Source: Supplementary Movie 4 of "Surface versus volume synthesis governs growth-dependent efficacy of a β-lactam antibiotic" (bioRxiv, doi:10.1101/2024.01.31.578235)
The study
The authors expose Escherichia coli growing on rich or poor media to mecillinam, a β-lactam antibiotic that targets PBP2, a peptidoglycan enzyme used in cell elongation. They measure growth, survival and cell shape in bulk cultures and in microfluidic "mother machine" devices.

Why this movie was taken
It follows up the experiments with cells confined in narrow channels. Strain RJA002 (MG1655 derivative with constitutive YFP) was grown for 10 h in rich medium (MOPSgluRDM) in BSA-coated channels, given as 25 µm long and 1.6 µm wide, then exposed to mecillinam (1.5 µg/ml) for 3 h. Flow was then stopped and cells were imaged as they left the channels. Brightfield only, no fluorescent marker shown; 10 frames per second. Single view: a column of horizontal narrow channels; the region left of the dark vertical edge is presumably the feed channel. A white box outlines the lowest channel; its meaning is not stated. No clock or scale bar is visible.

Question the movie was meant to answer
What shape do mecillinam-treated cells have once they are outside the narrow channels, and how does it compare with cells in the channels and cells that were never confined?

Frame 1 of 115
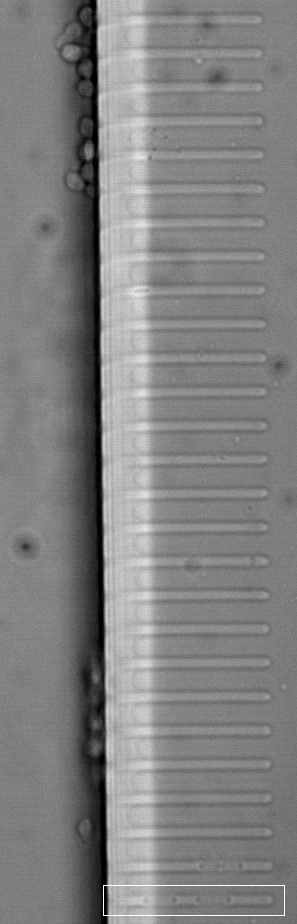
Escherichia coli normally stays rod-shaped because two peptidoglycan-building machines share the work: the elongasome (MreB, RodA and the transpeptidase PBP2) inserts wall along the sides, and the FtsZ-guided divisome, with PBP3, builds the new poles. Mecillinam acylates PBP2, so side-wall elongation fails while mass growth can continue. In other work, such cells lose rod shape and grow into large spheres that eventually lyse (PMC5549755). A 1.6 µm channel could limit that widening mechanically, and the experiment asks whether cells that grew confined under the drug remain rods once the walls no longer hold them.

After 3 h of drug, the cells in the feed channel are already rounded. They cluster along the channel mouths, mostly near the upper rows, as spheres or ovoids visibly broader than the narrow channels, which fits loss of PBP2-dependent width control. This frame cannot tell whether they rounded after leaving the channels or grew outside all along. One isolated cell near the lower rows is more tapered. Most channels are empty, filled only with medium. The boxed channel holds two separate elongated cells, one of about 4 µm close to the mouth and one of about 4.5 µm deeper in, with medium between and behind them. Its neighbour holds a body of nearly 6 µm, possibly pinched in the middle, so a dividing cell or two touching cells. Their elongation could be imposed by the walls or built into the peptidoglycan, and only their exit can separate the two.

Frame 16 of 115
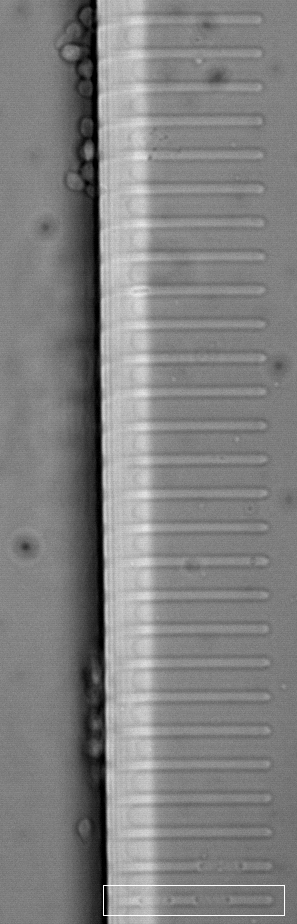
The outer cell in the boxed channel is sliding toward the mouth: both its poles move outward together by about 0.7 µm in 1.5 s, near 0.5 µm/s, while its length stays near 4.2 µm. The deeper cell moves the same way by only 0.1–0.2 µm, and the cell body in the neighbouring channel does not move. Growth cannot explain this, since even a 20 min doubling time would lengthen a full channel of cells by only hundredths of a micrometre in 1.5 s. A small pressure difference or flow past the mouth probably draws the cells out passively. Swimming is unlikely, because *E. coli* swims through tunnels of similar width at roughly half its free speed of almost 30 µm/s (PMC7214458), unless wall friction is very strong.

The medium in the feed channel has not come fully to rest. An out-of-focus cell or particle sweeps past at over 300 µm/s in the first half second, and a second follows the same way at about 130 µm/s, closing on the device edge.

The rounded cells at the channel mouths keep their positions and outlines despite this flow, so they are probably stuck there. No cell has left a channel yet, so whether confined cells keep an elongated wall remains open.

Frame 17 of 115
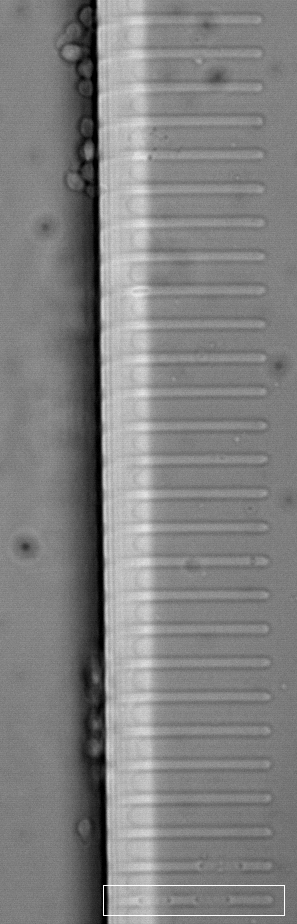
The confined cells are still inside their channels, and 0.1 s is far too short for growth, wall synthesis or rounding to change their shape. The outer cell in the boxed channel advances again by slightly under 0.1 µm, close to the limit of what can be read in one step but in line with the 0.5 µm/s slide already under way. The neighbouring body stays put.

The clearest change is in the feed channel, where the out-of-focus cell or particle drifting along the edge moves about 9 µm, so the medium there is still travelling at roughly 90 µm/s. The rounded cells at the channel mouths hold their positions and outlines against this flow, so they still appear adhered or lodged. With no cell released yet, the shape of a previously confined cell remains untested.

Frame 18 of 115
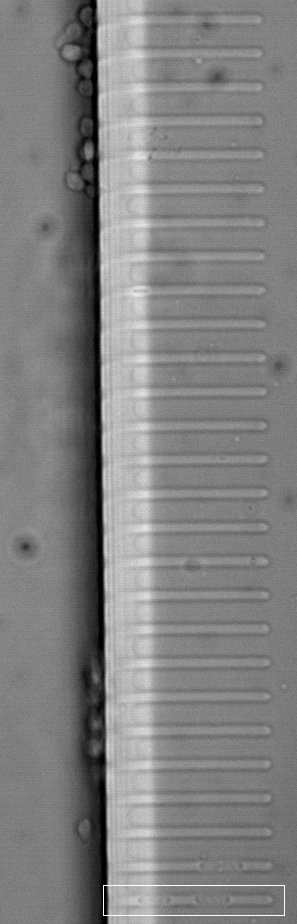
The outer confined cell continues its slow slide, though over 0.1 s the step is only a few hundredths of a micrometre and cannot be told from noise on its own. It fits the motion of the preceding 1.6 s, during which both poles shifted outward by about 0.8 µm in total. The deeper cell and the neighbouring body show no measurable change, and none leaves its channel.

In the feed channel the out-of-focus cell or particle is carried another 6–7 µm along the edge, near 65 µm/s, so residual flow persists and is slower than before, probably because this object has come closer to the wall. The rounded cells along the channel mouths keep their positions and outlines, so they still seem held there. Whether the confined cells' elongated form is built into their peptidoglycan or only imposed by the channel walls remains untested.

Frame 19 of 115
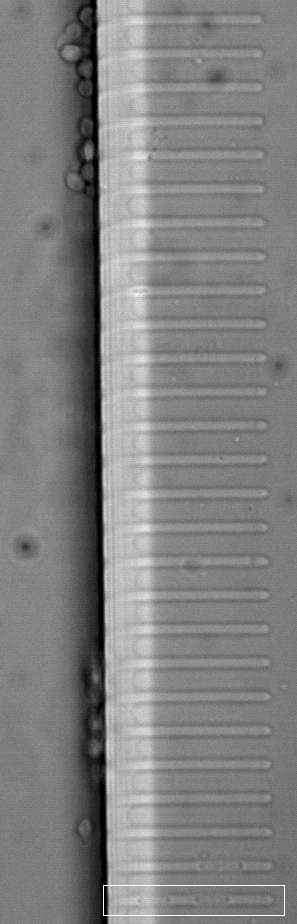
The outer cell in the boxed channel keeps creeping toward the mouth, by up to about 0.1 µm in this 0.1 s, with its length unchanged. The deeper cell and the neighbouring body do not measurably move. In the feed channel the out-of-focus cell or particle beside the wall travels another 7 µm or so, near 70 µm/s, in the same direction as before.

The rounded cells just outside the upper channels hold their place and shape. Taking the channels as 25 µm long, the largest cell of the lower cluster is roughly 2.5–3 µm across, well beyond the 1.6 µm channel width, as expected if blocked PBP2 leaves cells growing without width control. Its outline is smooth and unbroken, with no visible bulge or emptied ghost, so it has probably not lysed, though brightfield cannot show whether it is viable. Its earlier history, confined or not, remains unknown.

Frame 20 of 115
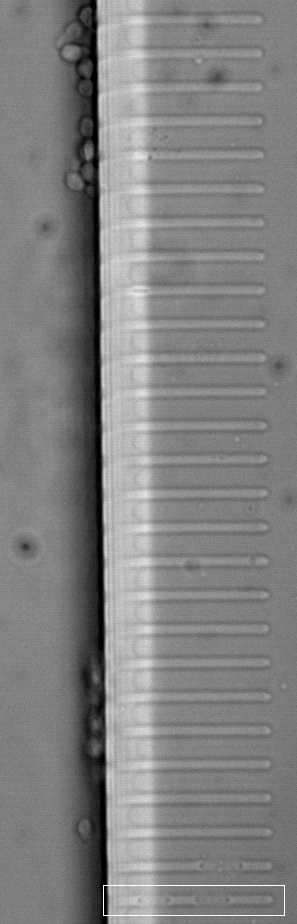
The outer cell in the boxed channel has now slid about 1 µm outward since the start, and this 0.1 s adds only a few hundredths of a micrometre. No cell leaves a channel, so the elongated form of the confined cells is still untested.

The rounded cells outside the upper channels have held the same places and outlines for about 2 s. Medium is meanwhile moving beside them: the out-of-focus cell or particle near the edge advances another 6 µm, about 60 µm/s, toward them. A free sphere of 2.5–3 µm would be swept along by such flow and would also wander several tenths of a micrometre by diffusion, and a swimming cell would travel much further. These cells are therefore probably stuck to the wall or to each other, and none is visibly swimming.

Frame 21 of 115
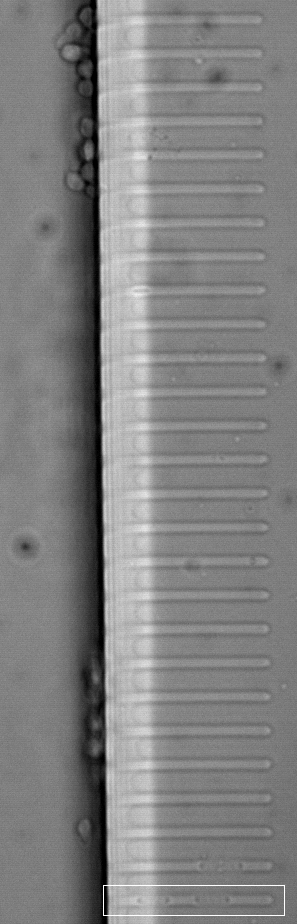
The confined cells keep their slow motion: the outer cell of the boxed channel moves less than 0.1 µm in this 0.1 s, a step that extends its 1 µm slide, while the deeper cell and the neighbouring body show no measurable change. Their shape after release is still untested. In the feed channel the out-of-focus cell or particle drifts another 7 µm and passes close to the lodged cells without dislodging them.

The lower cluster of cells outside the upper channels stays fixed, with cells touching each other and the device edge, which continues to favour adhesion or lodging. These cells are not uniform spheres: the largest is nearly round, while the one highest in the cluster is ovoid, roughly 2 by 3 µm. Such variation would fit a population losing width control at different stages of growth and division, since mecillinam blocks PBP2 but leaves PBP3-dependent septation possible. No constriction is visible, however, and the dark edge may hide part of the ovoid cell's width, so its elongation could be partly apparent.

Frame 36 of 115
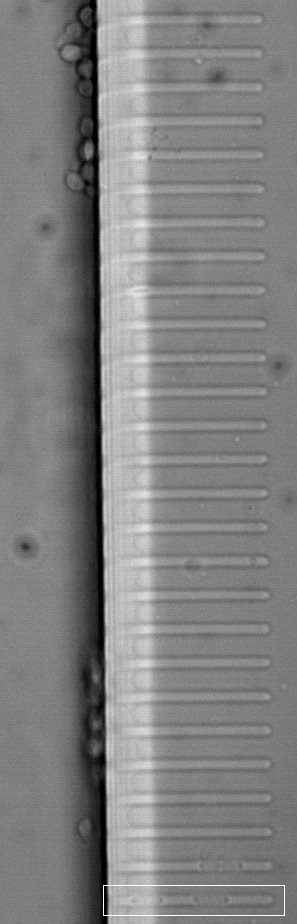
The outer cell in the boxed channel slides out by another 0.9–1 µm in 1.5 s, near 0.7 µm/s and slightly faster than at the start, while the neighbouring body does not move. The deeper cell follows in the same direction but only by about 0.2 µm, so the two are not pushed as one plug and the medium-filled gap between them widens. Growth would add only about 0.02 µm over a full channel in that time. A small pressure difference along this one channel is a more likely cause, with friction easing as the cell nears the mouth.

A small rounded cell also drifts briefly into view beside the uppermost lodged cell, moves a few micrometres away from the edge over about 0.5 s and is carried off. It is only about 1.5 µm across, narrower than the lodged spheres, so it could be a rod seen nearly end-on or a small round cell. Where it came from is not visible. The rounded cells outside the upper channels keep their contacts and outlines, with no visible lysis. No cell has emerged from the boxed channel, and its unconfined shape is still untested.

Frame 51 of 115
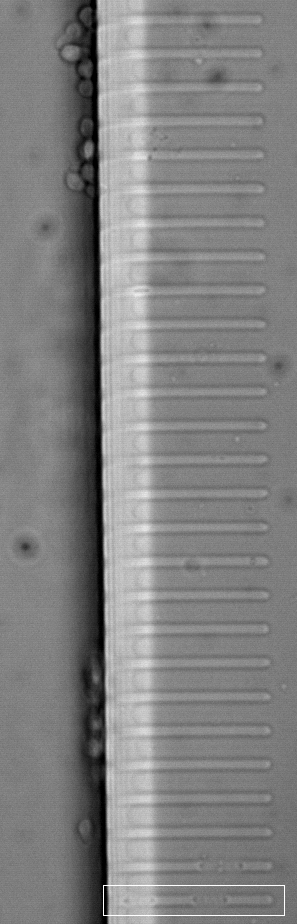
The outer cell in the boxed channel is accelerating toward the mouth: its rear pole advances about 1.4 µm and its front pole about 1.1 µm in 1.5 s, roughly 0.9 µm/s, and the whole cell now lies in the bright zone near the exit. The deeper cell follows by less than 0.2 µm and the neighbouring body stays in place. Growth remains far too slow to explain this. A slight pressure imbalance drawing medium along this one channel is a likely cause, and the gain in speed would fit wall friction falling as the cell nears the opening. Flagellar swimming would normally be much faster, although friction with the walls could slow it.

The sliding cell remains elongated along the channel with no visible widening. Its apparent pole-to-pole length drops from about 4.0 to 3.7 µm while the deeper cell stays near 4.4 µm. This could be a slight elastic relaxation near the mouth, but the brighter background may simply make the poles appear closer. The rounded cells outside keep their contacts and outlines, without visible lysis. No cell has emerged, so its shape once free is still untested.

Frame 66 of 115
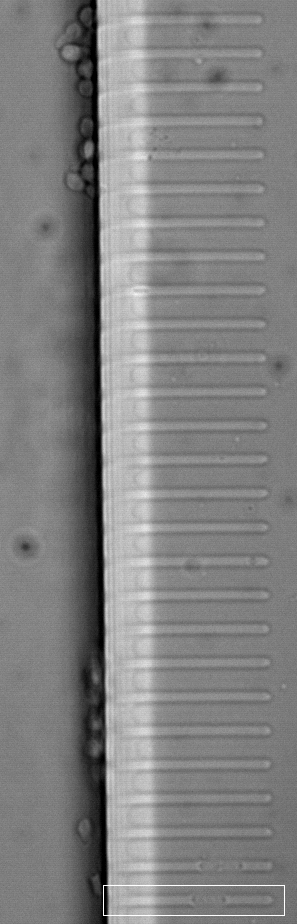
The outer cell leaves the boxed channel. It can be followed all the way through the mouth: it speeds up from about 1 µm/s to several µm/s, then shoots out in the last 0.1 s before clearing the edge, moving about 4 µm. Slow creep followed by sudden release fits wall friction falling away as less of the cell remains inside, with flow past the mouth perhaps pulling on the protruding end. It comes out end first along the channel axis, and within 0.2–0.3 s the current in the feed channel has swung it nearly parallel to the device edge. The deeper cell moves only about 0.2 µm and stays behind.

The free cell is narrow and elongated, roughly 3 µm long. A wall squeezed only elastically should spring back quickly: non-growing *E. coli* bent by flow return to their original form, while cells that grow under load keep the bend (PMC3879274). This first view therefore leans toward elongation built into the peptidoglycan, although the dark edge still hides part of the cell's width. Its apparent length kept falling as it crossed the mouth, so a small elastic change cannot be excluded. The rounded cells nearby remain stuck and unchanged, giving a contrast with cells of unknown history.

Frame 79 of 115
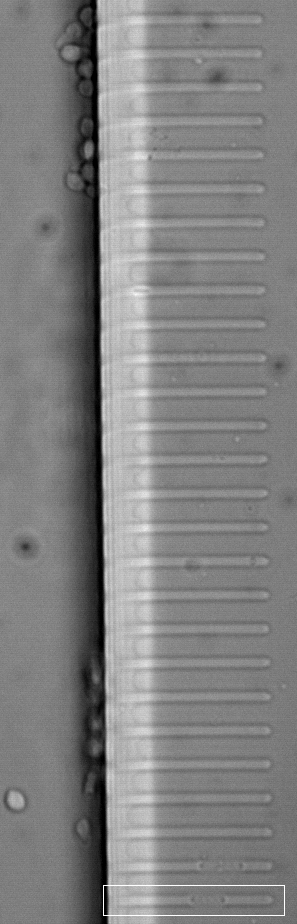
The cell released from the boxed channel keeps a rod-like form now that no channel surrounds it. It travels about 15 µm along the device edge in 1.3 s and pivots as it meets the stationary tapered cell. There it briefly stands on end, showing a compact round spot about 1.4 µm across, and 0.1 s later it is a rod again. Before and after, it is blunt-ended, roughly 3–3.5 µm long and about 1.3–1.6 µm wide, close to the channel width. Seeing both its side and its narrow cross-section largely removes my earlier worry about hidden width. Most elastic recoil should be finished by now, so its form is probably fixed in the peptidoglycan: with PBP2 blocked, remaining wall synthesis may have grown into the mold the walls provided. Active re-rounding by new growth would take minutes, so this does not show that the cell can maintain the shape.

A plump, smooth cell of about 2.5 by 3 µm appears in the feed channel in the last 0.2 s, a clear contrast, though its history is unknown. Flow probably carries the rod, but slow swimming cannot be excluded.

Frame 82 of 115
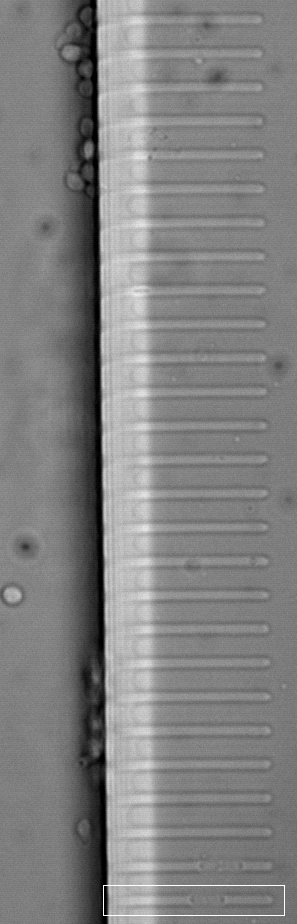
The medium is carrying cells of both shapes along the feed channel. The plump cell travels about 30 µm in 0.3 s in nearly equal steps, roughly 100 µm/s. *E. coli* typically swims at a few tens of µm/s, so this cell is being carried. The rod, close to the device edge, goes the same way at only about 12 µm/s, as expected if wall drag slows the fluid there, so swimming is not needed to explain its motion.

The rod swings away from the edge as it reaches the lodged cells, its outer end sweeping forward by roughly 50°, probably turned by shear and contact. It keeps straight sides and its full length to the last frame. There only its outer pole stands out, as a small ring, because the rest of the rod lies across the lodged cells and blends with them. It turns like a stiff body rather than bending or rounding. The plump cell stays about 2.5–3 µm across as its outline changes slightly, probably by tumbling, which fits near-spherical growth without PBP2, though its history remains unknown.

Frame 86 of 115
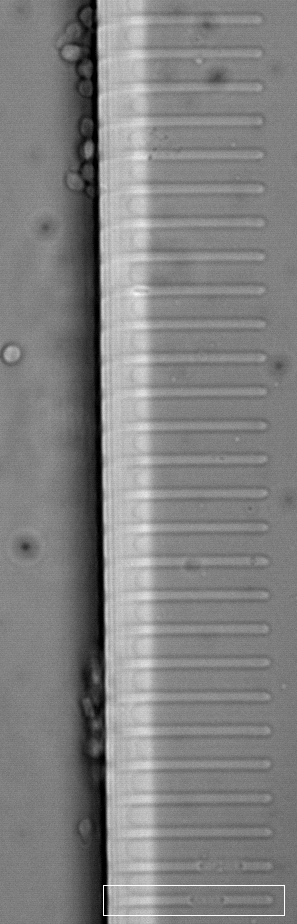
The released cell still behaves as a stiff rod while flow turns it over the lodged cells. It pivots through about 100° in 0.4 s, first pointing straight out from the edge and then tilting forward, always in the same sense and with no change in length. Its inner end is hard to see only while it overlaps the lodged cells, and by the last frame it stands clear as a slender oblique form about 3 µm long. A softer or rounding cell would have bent or shortened on this contact. It has advanced roughly 8 µm, so about 20 µm/s, a little faster than before. Flow that is faster away from the edge could both carry and turn it.

The plump cell is carried another 37 µm or so in even steps, still near 95 µm/s. Its outline goes from round to ovoid and back in fractions of a second, far too fast for wall remodelling, so it is probably a tumbling, slightly asymmetric ovoid of about 2.5–3 µm. At every angle seen it is broader than the rod, so the contrast in width is not a viewing artefact. The cells left in the channels do not visibly move.

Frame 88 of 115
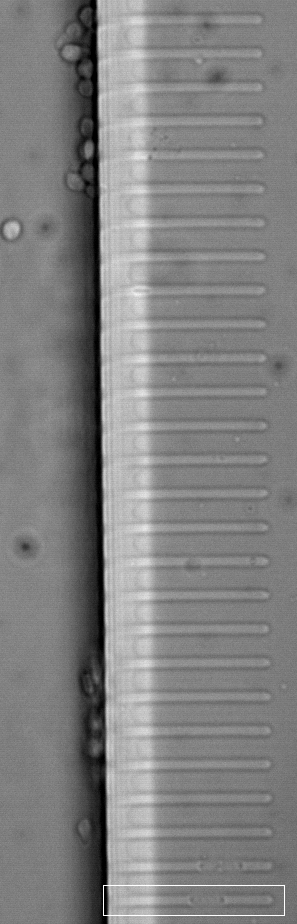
The released cell keeps its stiff rod form as flow carries it along the lodged cells. It advances about 4 µm in 0.2 s, so still near 20 µm/s. Its outline briefly looks shorter and plumper, then becomes an elongated form again, about 3–3.5 µm long and close to the channel width, lying more nearly parallel to the device edge. Such a rapid change and recovery is best explained by turning and overlap with the lodged cells, because wall growth could not reshape it this fast. The rod does not stick as those cells did, though their adhesion history is unknown.

The plump cell travels another 19 µm or so at the same steady 95 µm/s, alternating between nearly round and an ovoid of roughly 2.6 by 3.2 µm, which again fits tumbling. Its smooth, unbroken outline gives no sign of lysis. The cells remaining in the boxed channel do not move, so only one confined cell has clearly tested shape after release.

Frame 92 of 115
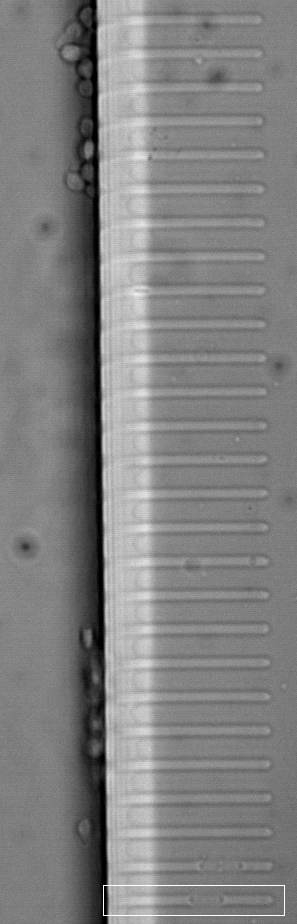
The released cell comes clear of the lodged cells still elongated and stiff, which strengthens the case that its rod form is fixed in the peptidoglycan. Flow carries it about 7 µm along the device edge in 0.4 s, still near 17 µm/s. As it separates from its neighbours it shows a blunt-ended outline about 3 µm long and 1.5–1.8 µm wide, lying nearly parallel to the edge. This supports my earlier view that its brief plump look came from turning and overlap. About 2.5 s after release it has not visibly widened, so elastic recoil is unlikely, but minutes of growth would be needed to show whether it can keep this shape without PBP2.

The plump cell moves on at about 100 µm/s, nearly round and then slightly ovoid as it tumbles, and leaves the view with its outline intact. The cells left in the boxed channel stay put, so the result still rests on one released cell.

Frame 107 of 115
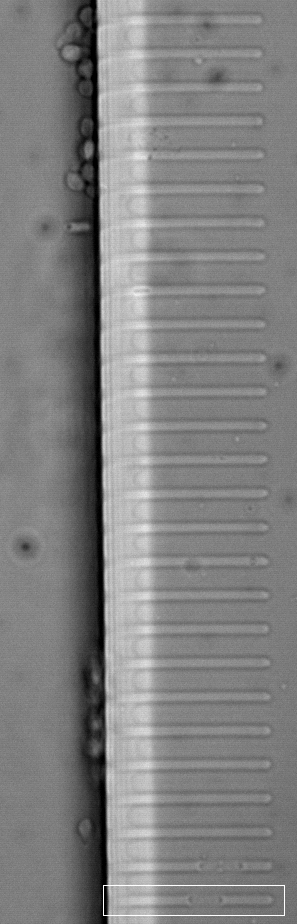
The released cell tumbles freely as a rigid rod in the flow, so its elongated form no longer depends on contact with the channel, edge or lodged cells. It travels about 60 µm in 1.5 s, near 40 µm/s, roughly double its speed beside the lodged cells. That speed alone would be possible for swimming, but flagella push a cell along its axis, and this one often travels broadside, turning steadily in one direction by about half a turn in 0.8 s. Faster medium farther from the edge would rotate a rod in just this sense.

Twice it swings through an end-on view. About 0.2 s into the interval it becomes a compact bright round spot about 1.4 µm across and is a rod again 0.1–0.2 s later, and about 0.9 s after that it shortens and brightens once more before recovering. The spot is as wide as the rod and no wider, as expected for a true rod with a round, channel-sized cross-section. Now nearly perpendicular to the edge, the cell measures about 3.4 µm by 1.3–1.5 µm, about half as wide as the largest lodged cells nearby. Some 4 s after release it shows no widening, which further argues against elastic recoil, though not against slow re-rounding by growth.

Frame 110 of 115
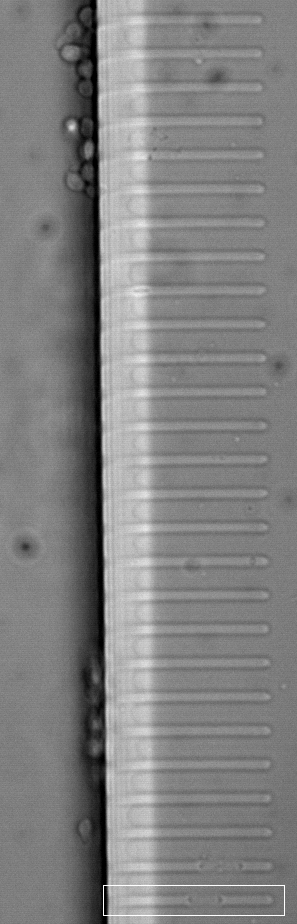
The released cell is probably swinging out of the image plane as flow carries it past the lodged cells, so it looks rounder without changing its wall. Lying across the flow at first, it turns oblique with its outer end leading, then shortens and brightens, and ends as a compact bright spot, all within 0.3 s. A rod seen end-on would concentrate transmitted light this way. If this cell had become a sphere of equal volume, it would be about 2 µm across, but the bright spot is nearer 1.5 µm, close to the rod's own width. Halo blurs that estimate, yet peptidoglycan could hardly remodel this fast, and the cell's earlier tip-and-recover episode supports tipping.

It covers about 15 µm, speeding from roughly 40 to 55 µm/s while slightly farther from the edge. That exceeds typical *E. coli* swimming, and its sideways posture again favours passive transport. The lodged cells and the remaining confined cells hold still.

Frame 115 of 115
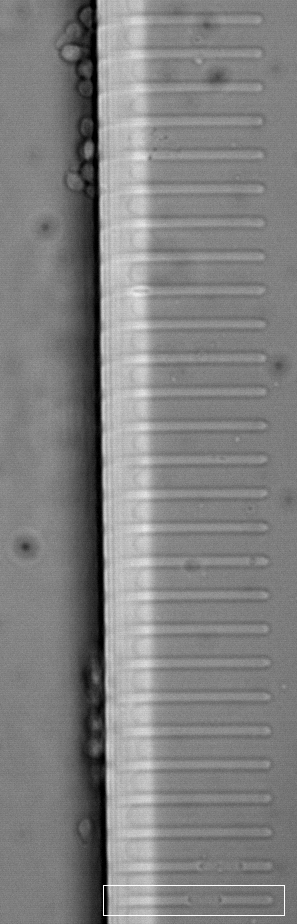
The released cell is carried over the last lodged cells and out of view without sticking to them. The compact spot gives way within 0.1 s to a somewhat longer, oblique outline, which favours a rod tipping out of the image plane over one rounding up. In the next 0.2 s it passes across the upper cluster, where its outline blends with the lodged cells, and beyond the uppermost one at about 60 µm/s. It is last glimpsed nearly 5 s after leaving the channel and is then gone.

Another broad, rounded cell briefly crosses the far margin of the feed channel at roughly 90 µm/s, too cut off to measure. The lodged cells stay put. The deeper cell of the boxed channel has crept outward only about 1.3 µm over the whole movie and is still inside.

Overall, one confined cell kept a near-channel width once free, beside much plumper cells of unknown history. This suggests that growth under mecillinam inside the walls built a rod-shaped peptidoglycan wall. Seconds of viewing cannot show whether that shape survives further growth without PBP2.

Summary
E. coli normally builds side wall with the PBP2-containing elongasome and poles with the divisome. Mecillinam blocks PBP2, so growing cells lose width control. After 3 h of drug, smooth, rounded cells up to about 2.5–3 µm across sit stuck outside the upper channels throughout the movie. Most channels are empty; the boxed one holds two elongated cells.

From the first frame the outer of these two cells slides outward, at about 0.5 µm/s and accelerating, probably drawn by a small pressure difference, while the deeper cell creeps at only about 0.1 µm/s and never leaves. Medium in the feed channel keeps moving throughout, shown by out-of-focus objects carried along it. At about 6.3 s the outer cell shoots out end first and swings parallel to the edge. It is a blunt rod, about 3–3.5 µm long and close to the channel width. Flow carries a much plumper cell past from about 7.7 to 9 s at nearly 100 µm/s. The rod travels more slowly beside the wall, pivots stiffly over the tapered and lodged cells, then tumbles without widening until it leaves near 11.2 s. It is briefly seen end-on several times as a round spot about 1.4 µm across, recovering within tenths of a second, so tipping explains these views better than wall remodelling.

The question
The movie answers partly. The one cell released from the boxed channel (outside from frame 64) stays a rod, most clearly in frames 79, 92 and 107, with its narrow cross-section shown in frames 74 and 94. Its width of about 1.3–1.8 µm matches the channel and does not increase over nearly 5 s, so confinement was not merely squeezing a sphere elastically. Its wall had probably been built as a rod. In other work, non-growing E. coli bent by flow recover elastically while growing cells keep the deformation (PMC3879274). A small elastic change is not excluded, because the cell's apparent length fell as it crossed the channel mouth. The plump cell (frames 78–91) and lodged cells are much broader, but the movie does not show whether they were ever confined. In the study's companion movies, cells in narrow channels stay short rods for hours of drug, while cells in channels with side baths, and those lying outside them, swell into ovoids. Only one cell was clearly tested here, and seconds cannot show whether the rod would round up with further growth.

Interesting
The plump cell seems larger as well as rounder: its outline implies roughly twice the rod's volume, about 8–11 µm³ against 3–5 µm³. Narrow cells may still divide while wide cells fail to complete FtsZ rings. In other work, mecillinam-treated spheres stop dividing, and extra FtsZ makes the elongation system dispensable (PMC5549755). Confidence is low, with one cell of each kind. Imaging FtsZ and division from drug addition in channels of several widths would test this.

The isolated cell near the lower channels is tapered, neither rod nor sphere. It could be a once-confined cell widening unevenly as new wall is inserted, or a cell deformed where it is attached. Confidence is low. Following released rods for an hour, with fluorescent D-amino acids marking new wall, would show where they widen.

Rounded cells stay stuck at the device edge while the rod touches and slides past them. Drug-treated spheres may adhere more, through altered surfaces or larger contact area, or may simply have settled longer. I am fairly sure of the sticking, not its cause. Measuring detachment of both shapes under controlled flow would separate these.

